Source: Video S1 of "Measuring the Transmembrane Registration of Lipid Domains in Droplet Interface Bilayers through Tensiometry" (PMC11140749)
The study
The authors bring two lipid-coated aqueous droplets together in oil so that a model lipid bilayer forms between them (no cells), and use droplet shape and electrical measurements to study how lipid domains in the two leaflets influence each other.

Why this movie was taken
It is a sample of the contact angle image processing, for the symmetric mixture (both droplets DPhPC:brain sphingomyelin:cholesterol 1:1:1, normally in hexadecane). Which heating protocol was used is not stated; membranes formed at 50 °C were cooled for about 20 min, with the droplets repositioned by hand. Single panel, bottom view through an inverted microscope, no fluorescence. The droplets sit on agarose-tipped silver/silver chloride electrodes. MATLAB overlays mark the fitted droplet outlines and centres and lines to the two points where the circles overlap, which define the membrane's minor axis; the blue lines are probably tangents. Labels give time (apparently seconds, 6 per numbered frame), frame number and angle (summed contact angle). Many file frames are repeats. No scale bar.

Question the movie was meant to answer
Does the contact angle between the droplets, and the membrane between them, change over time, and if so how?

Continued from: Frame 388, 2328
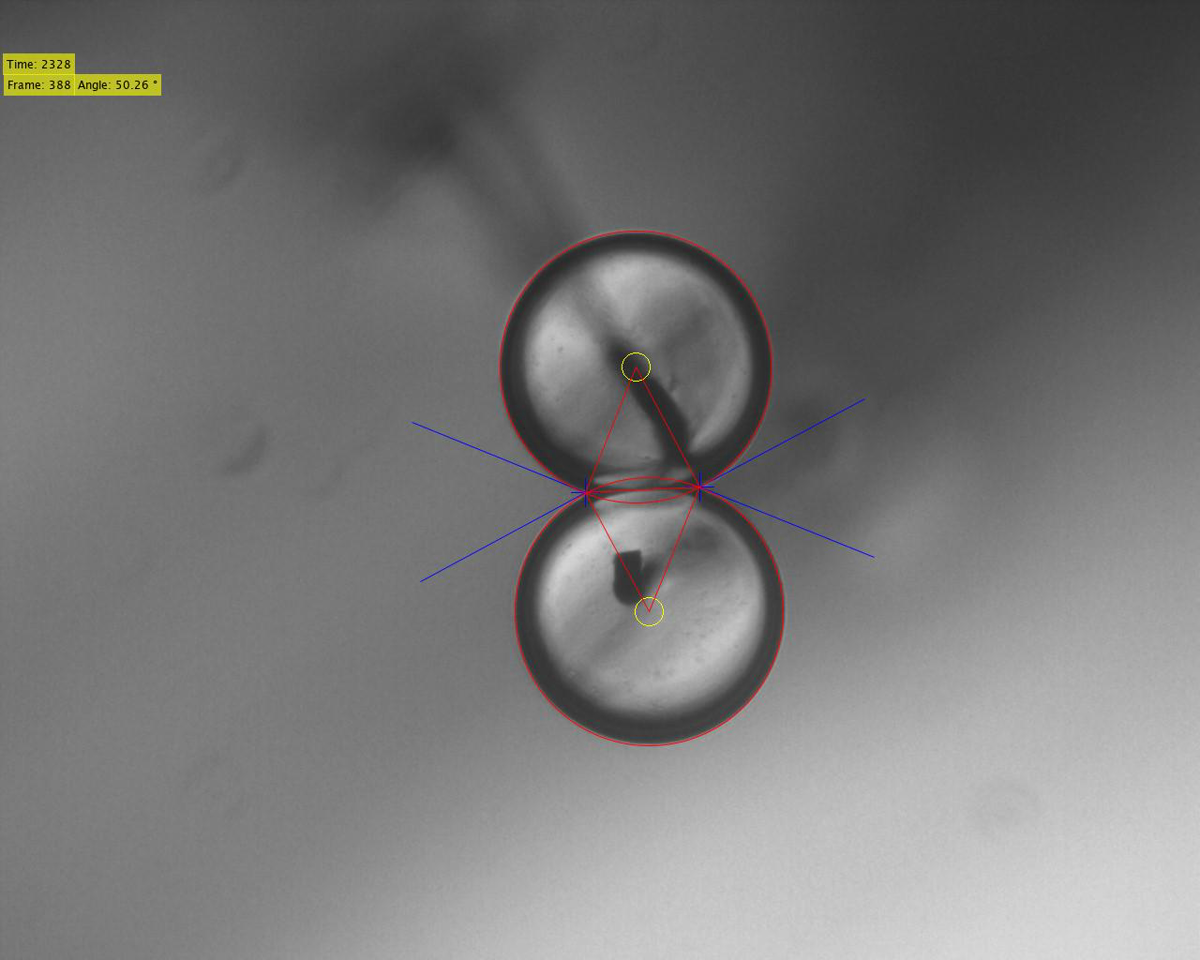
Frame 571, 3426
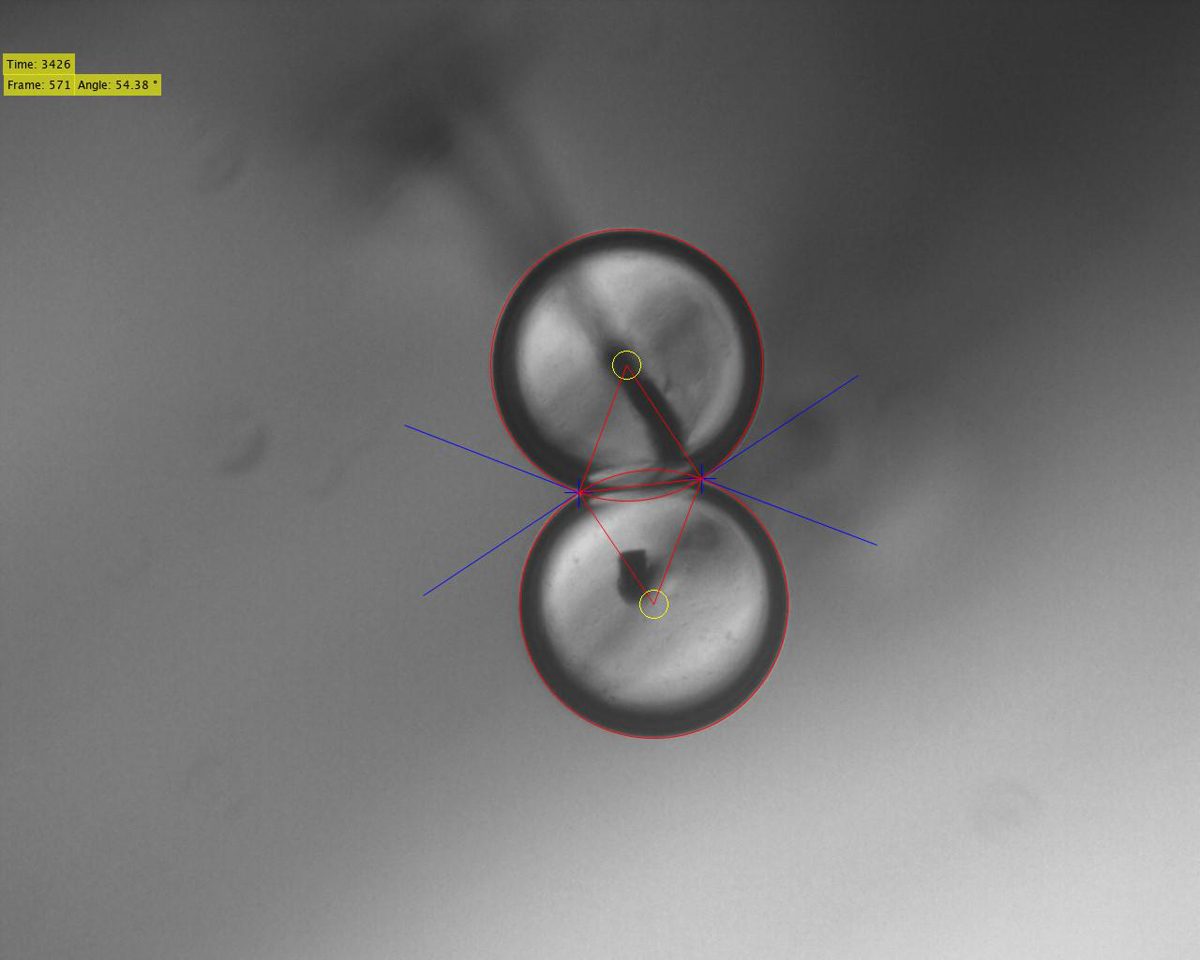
The bilayer is still gaining area slowly, as its tension keeps creeping down relative to the monolayers'. The summed angle scatters between 48.9° and 55.8°, but its typical value rises by about 2–3°, from near 51° to near 53.5–54°; the two endpoints, 50.26° and 54.38°, overstate this a little. The contact widens from about 43% to 45–46% of a droplet diameter, roughly 10% more membrane if circular, and adhesion energy rises from about 19% to 21–22% of monolayer tension. The droplet centres draw closer while droplet sizes hold, fitting continued monolayer zipping.

The pair tilts about 3° further as each droplet and its electrode drift slowly together, in opposite directions and without any jump. The 49° and 56° readings come within 20 s of each other near clock 3050, so swings that large are mostly measurement scatter rather than membrane events.

If cooling began near the start, a 20-minute ramp would now be over, making slow hexadecane loss or domain growth and alignment likelier causes, though the angle cannot separate them.

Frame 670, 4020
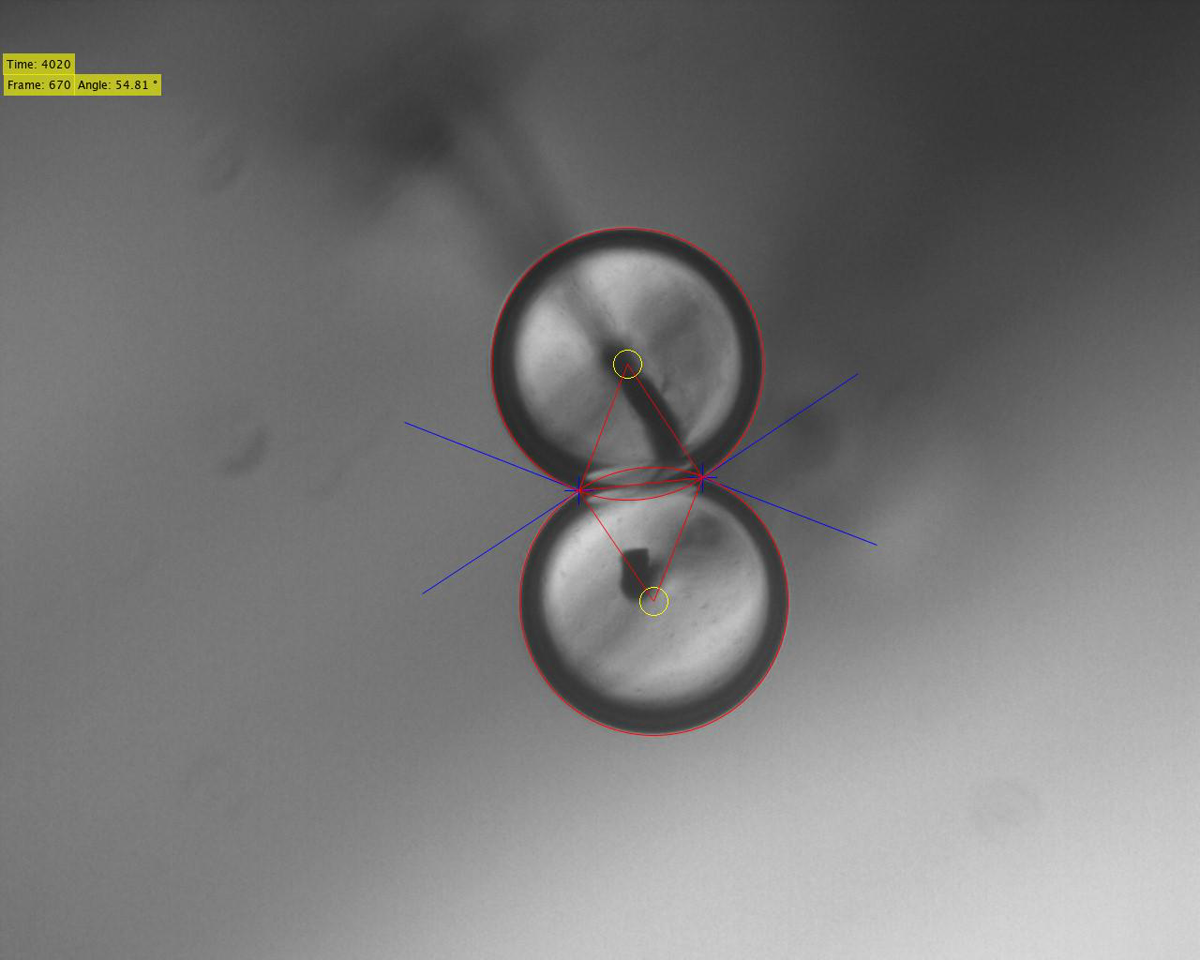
The bilayer keeps creeping outward, by only about 1–1.5° in ten minutes. The endpoints barely differ, 54.38° and 54.81°, and single readings run from 50.8° to 56.0°. Taken together, however, the readings rise from about 53.3° in the first third to 54.7° in the last, and the droplet centres move about 0.6% closer over the same time. The contact stays near 45–46% of a droplet diameter and adhesion energy near 22% of monolayer tension, so the amount of monolayer zipped into membrane is small but not zero.

The electrodes and the pair's tilt barely change, yet neighbouring readings still differ by 3°. Much of that scatter is probably fitting error, which the fitted droplet radius feeds by flickering between fixed sizes.

Slow hexadecane loss or domain growth and alignment could sustain the creep, and there is no sign yet that it has ended. The intact membrane and steady droplet sizes argue against fusion or large water loss.

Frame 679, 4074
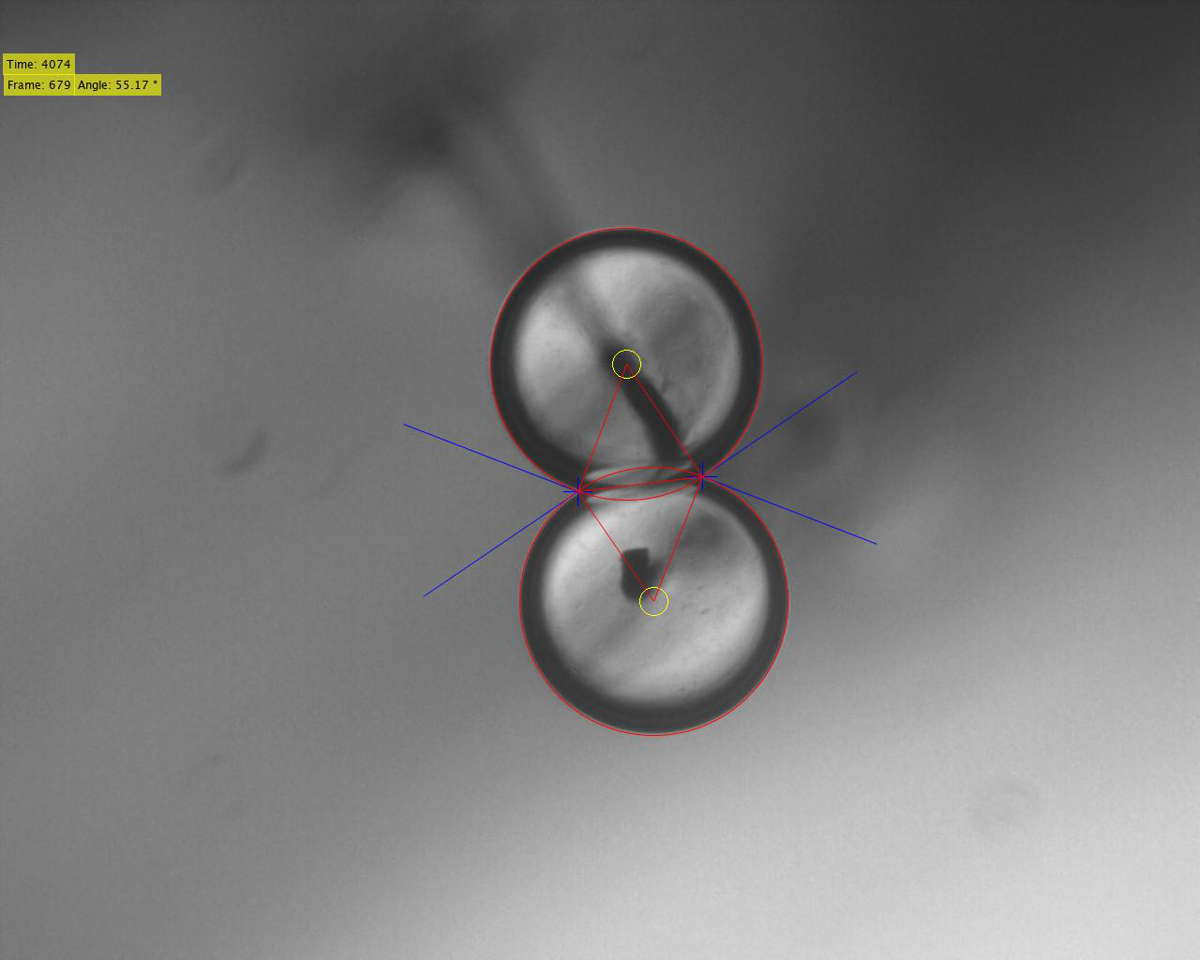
The bilayer stays at its tension balance, with no detectable gain or loss of area in this minute. The summed angle runs 54.81°, 54.17°, 54.79° and 55.17°, the contact remains near 46% of a droplet diameter, and adhesion energy is still about 22–23% of monolayer tension. Droplets and electrodes hardly move, so neither handling nor fusion is disturbing the membrane.

At the creep rate of the preceding half hour the angle would have risen only about 0.1°, too little to detect, so these readings neither support nor rule out a plateau.

Since clock 6, the bilayer's tension has fallen relative to its monolayers, from barely adhering to a firm, still intact contact. Early handling helped bring the droplets together, while hexadecane loss, cooling and domain alignment across the leaflets remain possible contributors. Separating them would need electrical measurements and comparison with other lipid mixtures.

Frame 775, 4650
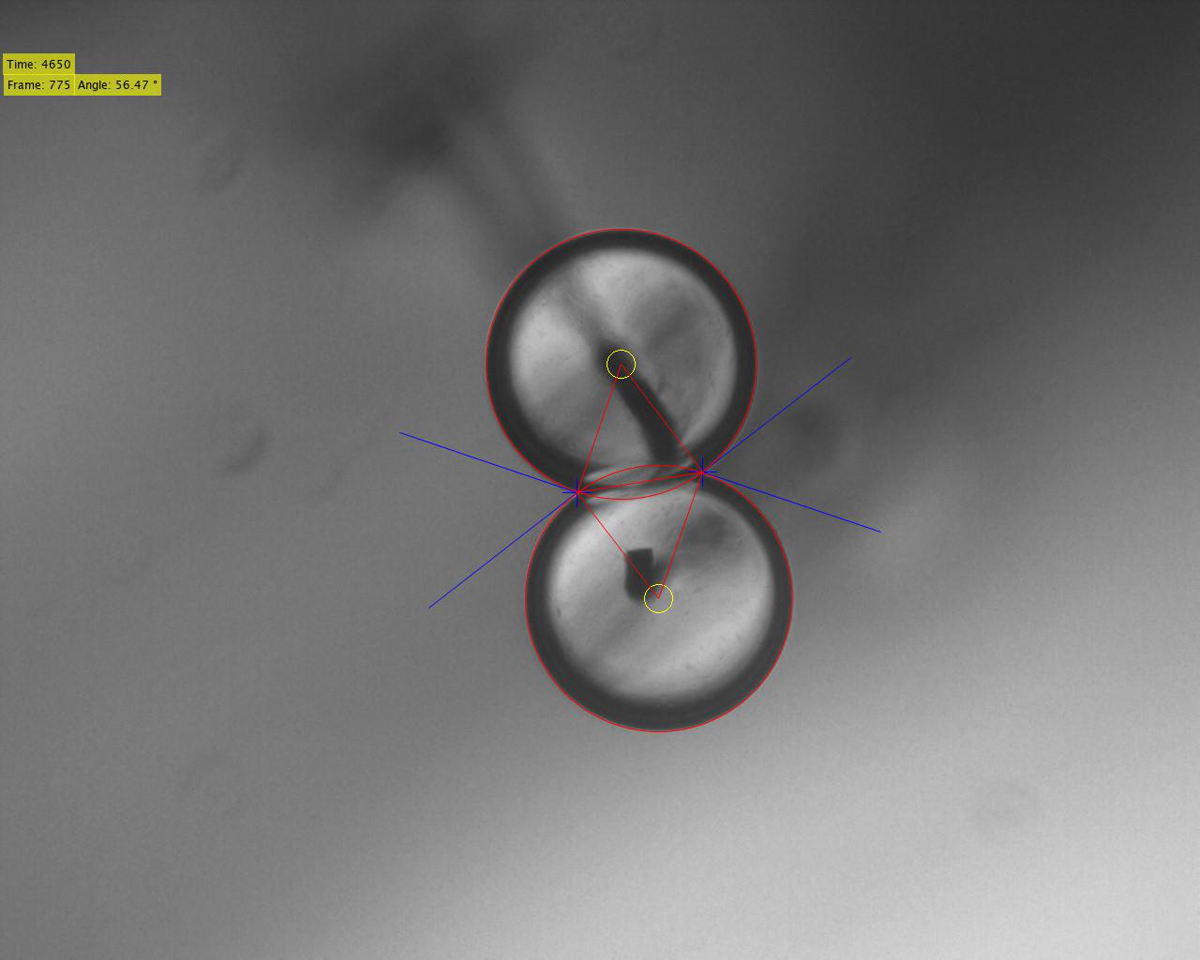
The bilayer still gains area slowly beneath a large scatter. Single readings run from 53.7° to 59.54° and end at 56.47°, and the high ones are not one spell of zipping: 57.8° and 58.2° at clock 4362–4380 are followed by 54.5° at 4398. The readings average about 55.3° in the first third of the interval and 56.6° in the last. Adhesion energy thus goes from about 23% to 24% of monolayer tension, and the contact ends near 47% of a droplet diameter. The droplet centres draw slightly closer.

The pair tilts by 2–3° as the droplets shift in opposite directions. From 4560 to 4632 this tilt takes nearly a degree at once, and the angle drops from 59.54° to 54.4° by 4614 before recovering toward 56°. A brief, partial unzipping by drag is possible there, but the dip is no larger than others in this interval that have no matching tilt, so fitting error may explain it.

Slow hexadecane loss or domain growth and alignment may still be lowering bilayer tension. Droplet diameters fall by 1% at most, too little to establish water loss.

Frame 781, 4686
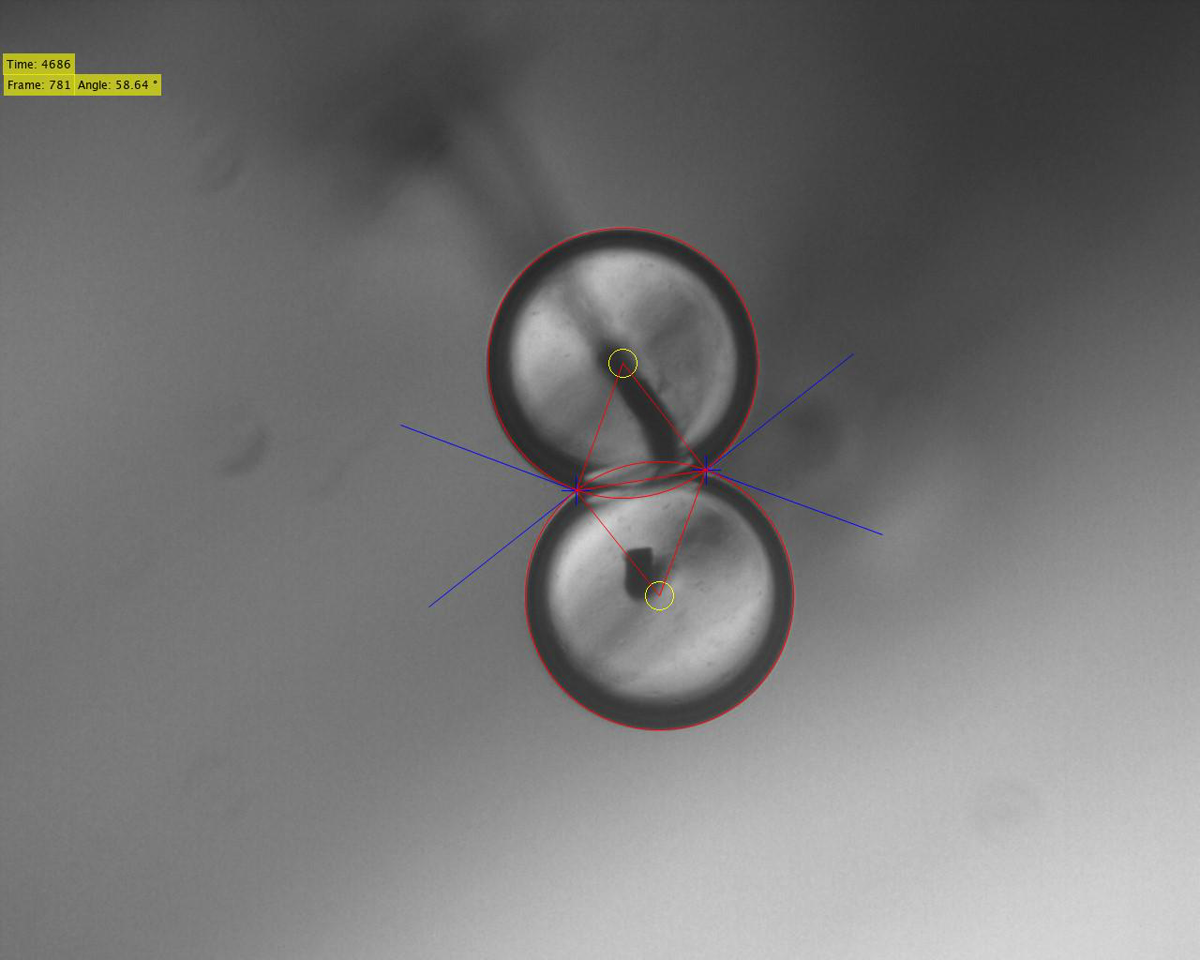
The bilayer stays intact and close to its tension balance, with an apparent small gain in area that is no larger than the usual scatter. The summed angle barely moves for the first 18 s (56.47° to 56.16°), then reads 58.64° by clock 4686. Taken at face value, the contact widens from about 47% to 49% of a droplet diameter, and adhesion energy goes from 24% to 26% of monolayer tension.

Droplet sizes hold to within the fit and both electrodes stay almost still, so neither fusion nor obvious handling explains the rise. The displaced droplet's outline fits slightly loosely along its outer edge and its fitted radius grows by about 0.7%, so fitting error probably contributes; slow hexadecane loss or domain alignment would be unlikely to produce a 2° step in 18 s.

The reading is compatible with recovery from the dip near 4614 as well as with scatter. Slow net zipping remains plausible, but this interval is too short to test it.

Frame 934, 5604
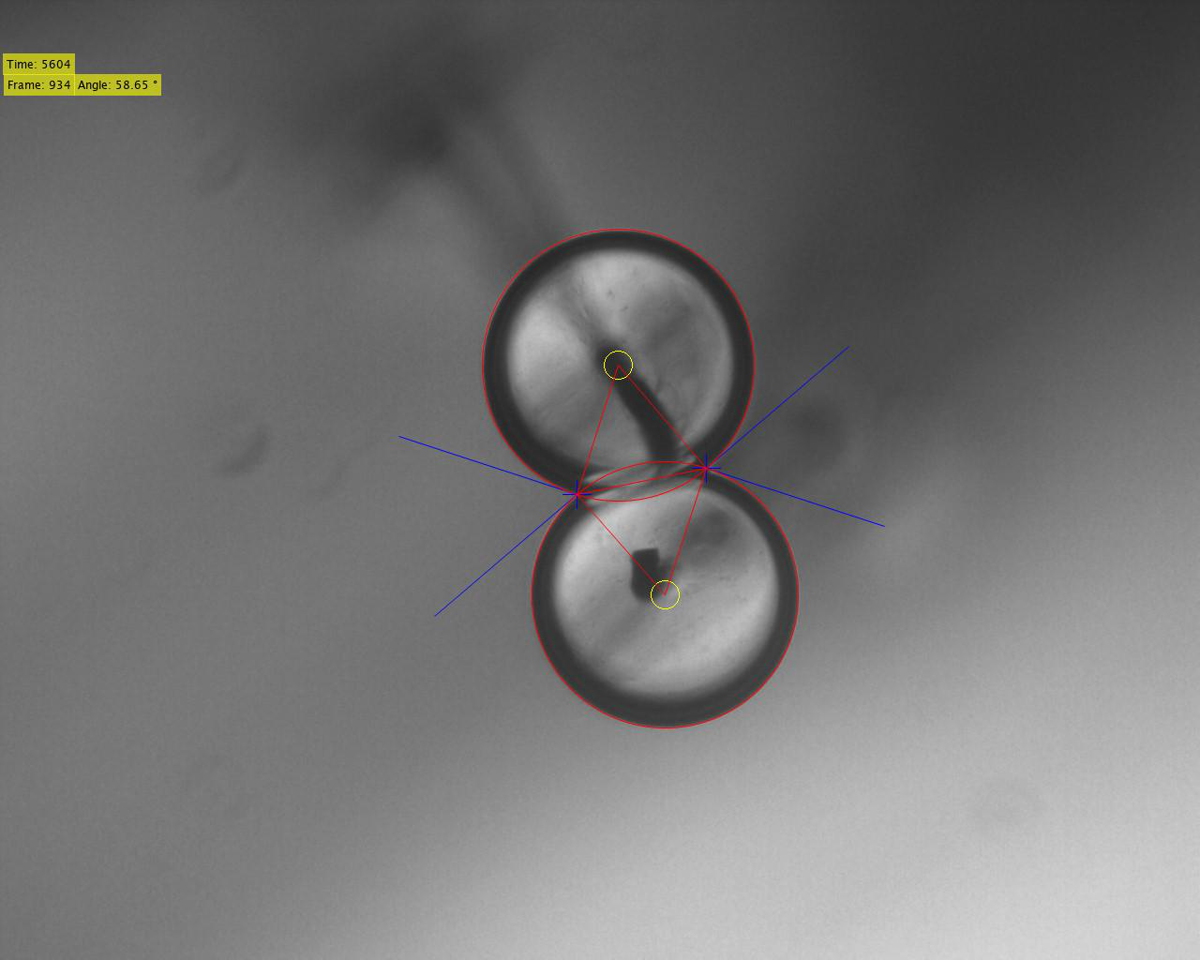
The bilayer goes on gaining area slowly over these 15 minutes, although its endpoints hide it. The summed angle starts at 58.64°, a high reading, and ends at 58.65°, with single values from 54.3° to 60.7° between. Its typical value nevertheless rises by about 1–2°, from about 57° to 58–59°, and the droplet centres move about 1% closer. The contact ends near 49% of a droplet diameter, and adhesion energy goes from about 24% to 26% of monolayer tension. The low readings at clock 4848 and 5298 coincide with a loose outline on one droplet, so they are at least partly fitting error rather than real unzipping.

The pair tilts by about 2.4° as the droplets slide in opposite directions, carrying their electrodes along, yet the membrane holds. Drift therefore turns the pair without lastingly peeling it apart.

Slow hexadecane loss or domain growth and alignment could drive the creep, and the angle cannot separate them. Nearly steady droplet sizes show no sign of fusion or large water loss.

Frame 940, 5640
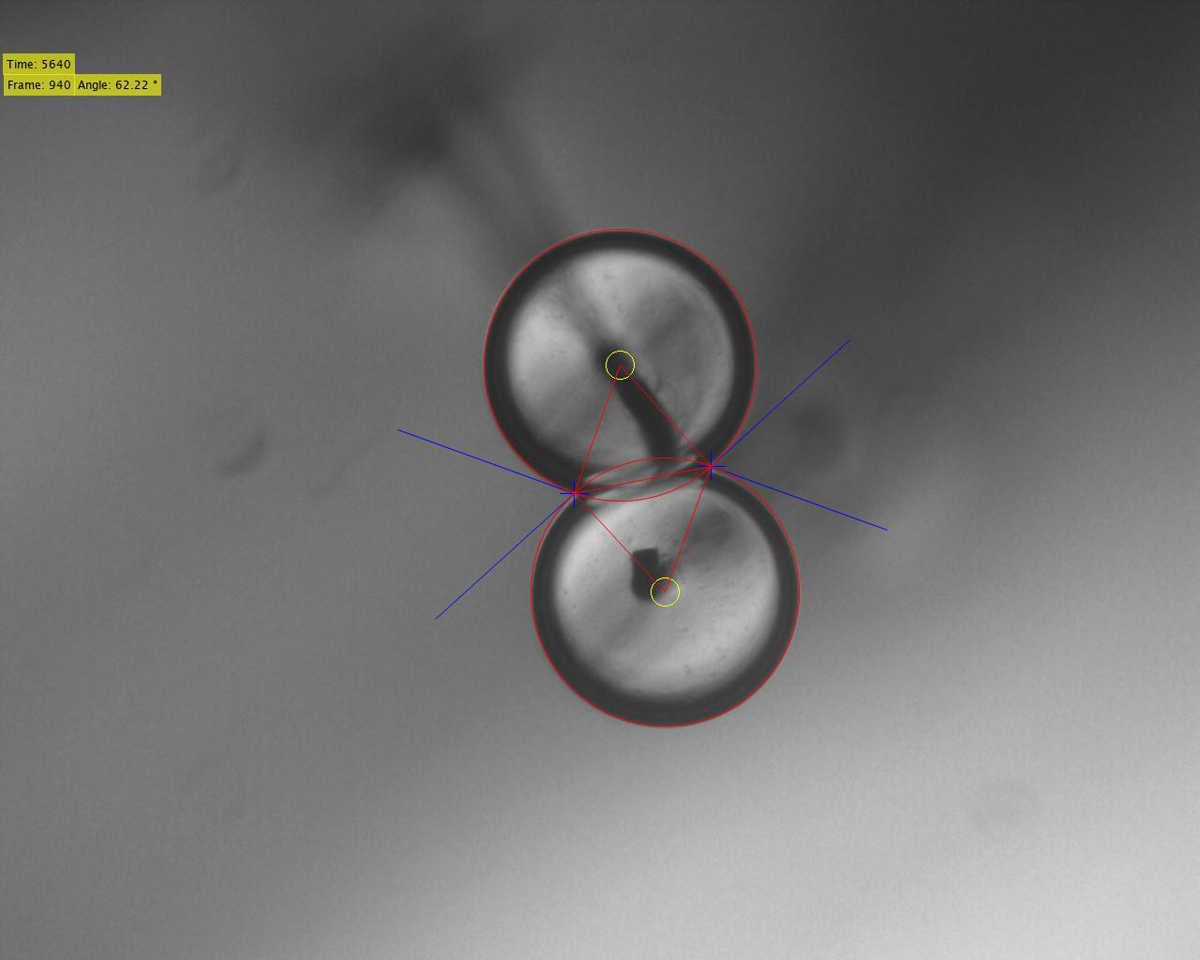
The bilayer remains intact and close to its tension balance, with an apparent gain in area that is probably mostly measurement scatter. The summed angle runs 58.65°, 59.99° and 62.22° over 36 s, the highest reading so far. Taken at face value, the contact widens from about 49% to 52% of a droplet diameter, and adhesion energy goes from 26% to 29% of monolayer tension.

Real zipping that fast should draw the droplets visibly together. Instead, both droplets and their electrodes stay almost still, while the fitted circle of one droplet grows by about 1% and its centre shifts toward the membrane. Fitting error could therefore supply much of the 3.6° rise.

Slow hexadecane loss or domain alignment would be unlikely to cause such a step, although either may still be lowering bilayer tension gradually. Later readings staying above 60° would strengthen the case for renewed zipping. There is no sign of fusion or handling.

